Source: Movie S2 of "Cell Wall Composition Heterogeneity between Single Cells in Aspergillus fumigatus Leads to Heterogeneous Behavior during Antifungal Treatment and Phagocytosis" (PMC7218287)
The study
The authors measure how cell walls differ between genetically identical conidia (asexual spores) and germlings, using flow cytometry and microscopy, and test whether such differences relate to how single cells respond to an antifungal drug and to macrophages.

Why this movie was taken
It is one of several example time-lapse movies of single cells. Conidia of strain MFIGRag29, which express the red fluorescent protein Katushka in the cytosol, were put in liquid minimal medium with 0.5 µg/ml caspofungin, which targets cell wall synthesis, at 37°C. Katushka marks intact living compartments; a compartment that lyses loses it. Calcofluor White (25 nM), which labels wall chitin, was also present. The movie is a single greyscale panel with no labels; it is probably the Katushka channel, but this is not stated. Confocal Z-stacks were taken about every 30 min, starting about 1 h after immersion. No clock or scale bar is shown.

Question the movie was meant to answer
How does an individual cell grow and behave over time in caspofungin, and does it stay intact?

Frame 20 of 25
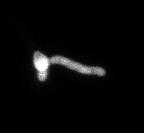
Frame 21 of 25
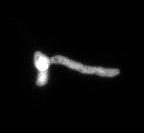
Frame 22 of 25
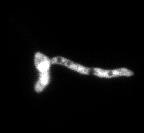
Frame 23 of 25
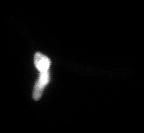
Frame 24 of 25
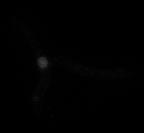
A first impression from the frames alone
Gaps appear in the cytoplasm as a visible warning before the second tube lyses. Frames show: a dim patch is already faintly visible near the tube base at about 11 h, several clear gaps exist at about 11.5 h while the tip still advances, and the whole tube is empty at about 12 h. The first tube and the body with the third tube showed no such gaps in their last scan before loss. Established: vacuoles exclude cytosolic protein and enlarge with stress or age. Inference: this tube passed through a sublethal stage, such as vacuole swelling after ion or water imbalance, while the other losses may have been sudden tip bursts. Two ways of dying may exist in one cell.

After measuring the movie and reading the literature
Gaps open in one fungal tube before lysis
In one drug-treated mould cell, four gaps without cytosolic signal appeared along a germ tube in the last picture before it emptied, probably swollen vacuoles, but the six other losses in the paper's films showed no such gaps, so this is a single case and not a proven warning sign.

The count comes first: gaps precede loss in one of seven loss events, in one of four treated cells. The event is real; the general 'warning' is not shown.

A conidium germinating in caspofungin loses its first tube, grows a second, then a third. In the last scan before the second tube empties, four gaps about 1-2 um long interrupt its cytosolic signal, the deepest by 78%. Three exceed anything inside any other tube in 63 screened frames; the weakest does not. The body and third tube in the same frame are unbroken and edges are sharp. One scan later the second tube is empty while the body survives.

Signal summed per unit tube length is the same before and during the gapped stage (1337 and 1353), while segments between gaps brighten by about 30%. Protein was pushed aside, not lost, so the tube was apparently still sealed. Its tip had advanced about 3.8 um since the previous scan, though perhaps not up to the moment of imaging. Swollen vacuoles fit best. Hollows that exclude Katushka also appear in conidial bodies of untreated cells and of a surviving treated cell. What the gaps are remains untested: there is no vacuole marker, and separation of cytoplasm or inward wall growth cannot be excluded.

The faint patch one scan earlier is no deeper than dips in a tube not seen to lyse. The long tubes of S1 frame 14 and S3 frame 22 had no gaps and vanished by the next scan; artificial gaps of the observed size placed in them were found in 9 of 9 trials, and in 27 of 29 over all tubes tested. Shallow gaps would be missed (1 of 29), the short first tubes are a weaker test, and the body is 21% saturated before its own loss. The 34 min interval could hide a short gapped stage in every case, so two ways of dying are not shown. Untreated tubes were filmed for only 12 frames, so age is not controlled.

The source paper describes this movie class as partial lysis followed by death; I found no mention of vacuoles or gaps, and Fig. 5 shows endpoints and population plots. The nearest paper, PMC12884456, shows dark occlusions in cytosolic signal, some followed by lysis, under AmBisome. Vacuole enlargement with lysis is known under olorofim, and membrane invagination before rupture under azoles. What is left as new is one sequence under an echinocandin. The open literature search is incomplete. Re-scoring the authors' 664 recorded cells would test it cheaply.

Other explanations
1. Cytoplasm separating or retracting in an already failing tube after a small pressure loss (about 15%). For: largest gap crosses the tube, outline narrows to 7 px, tube lost by next scan. Against: net tip advance and no loss of signal.
2. Ordinary age- or length-related vacuoles unrelated to lysis (about 8% as an alternative cause; if the gaps are vacuoles, coincidence with lysis also remains open at about even odds). For: body hollows in untreated cells. Against: comparably long tubes (S1 frame 14, 72 px; S3 frame 22, 89 px) have none, and inserted gaps were found there in 4 of 4 and 5 of 5. Age is not controlled.
3. Wall material pushing the membrane inward, as under azoles, where invaginations up to 3 um precede rupture (about 5%). For: size, timing, chitin rise under caspofungin. Against: other drug; caspofungin shrank those patches. Not testable without CFW.
4. Imaging fault or a scan caught in mid-lysis (about 2%). Against: neighbours normal, edges sharp, total signal on trend.
5. Septum at the widest gap: tube slightly narrower at x 89-95 from frames 19-21, but a septum alone does not give a 2 um gap, nor the other gaps, and both sides were empty by the next scan.

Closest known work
Nearest, opened: PMC12884456, A. fumigatus with cytosolic fluorescence. AmBisome gives dark 'cytosolic fluorescence occlusions', presumed vacuoles, peaking near 45 min; of 24 hyphae 11 kept them, 8 had vacuole lysis, 5 lysed later. Same: dark gaps in cytosolic signal, sometimes before loss, same species. Different: other drug, growth stopped first; the caspofungin passages I read describe tip lysis and regrowth, not occlusions. Left as new: one sequence under an echinocandin in a tube that had still advanced.
PMC7345704 (opened): olorofim enlarges vacuoles, seen as negative staining of cytosolic GFP, with later lysis; states caspofungin lysis is tip-specific. Different drug and time scale.
PMC6078979 (opened): azole wall patches and membrane invaginations up to 3 um before rupture, several manifestations of death. Different drug and structure.
PMC11069582, PMC13321839 (opened at keyword passages): echinocandin tip lysis; no vacuole passage returned.
PMC8706178 (not opened, abstract only): echinocandin death by time-lapse in fission yeast.

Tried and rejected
Frame 21 patch as a precursor: rejected. Slow leakage: rejected, signal per length constant by two methods. Defocus or scan fault: rejected. Detector hits in S1 frames 9-10 are the dark space between two adjacent conidia; those in S3 frame 17 and S4 frame 11 are small (4 and 7 px, about 0.4). The detector misses broad body hollows, so these were measured separately, and it misses shallow 3 px gaps (1 of 29 found). The general 'warning' claim: not supported, 1 of 7. The 11/11.5/12 h times: corrected.

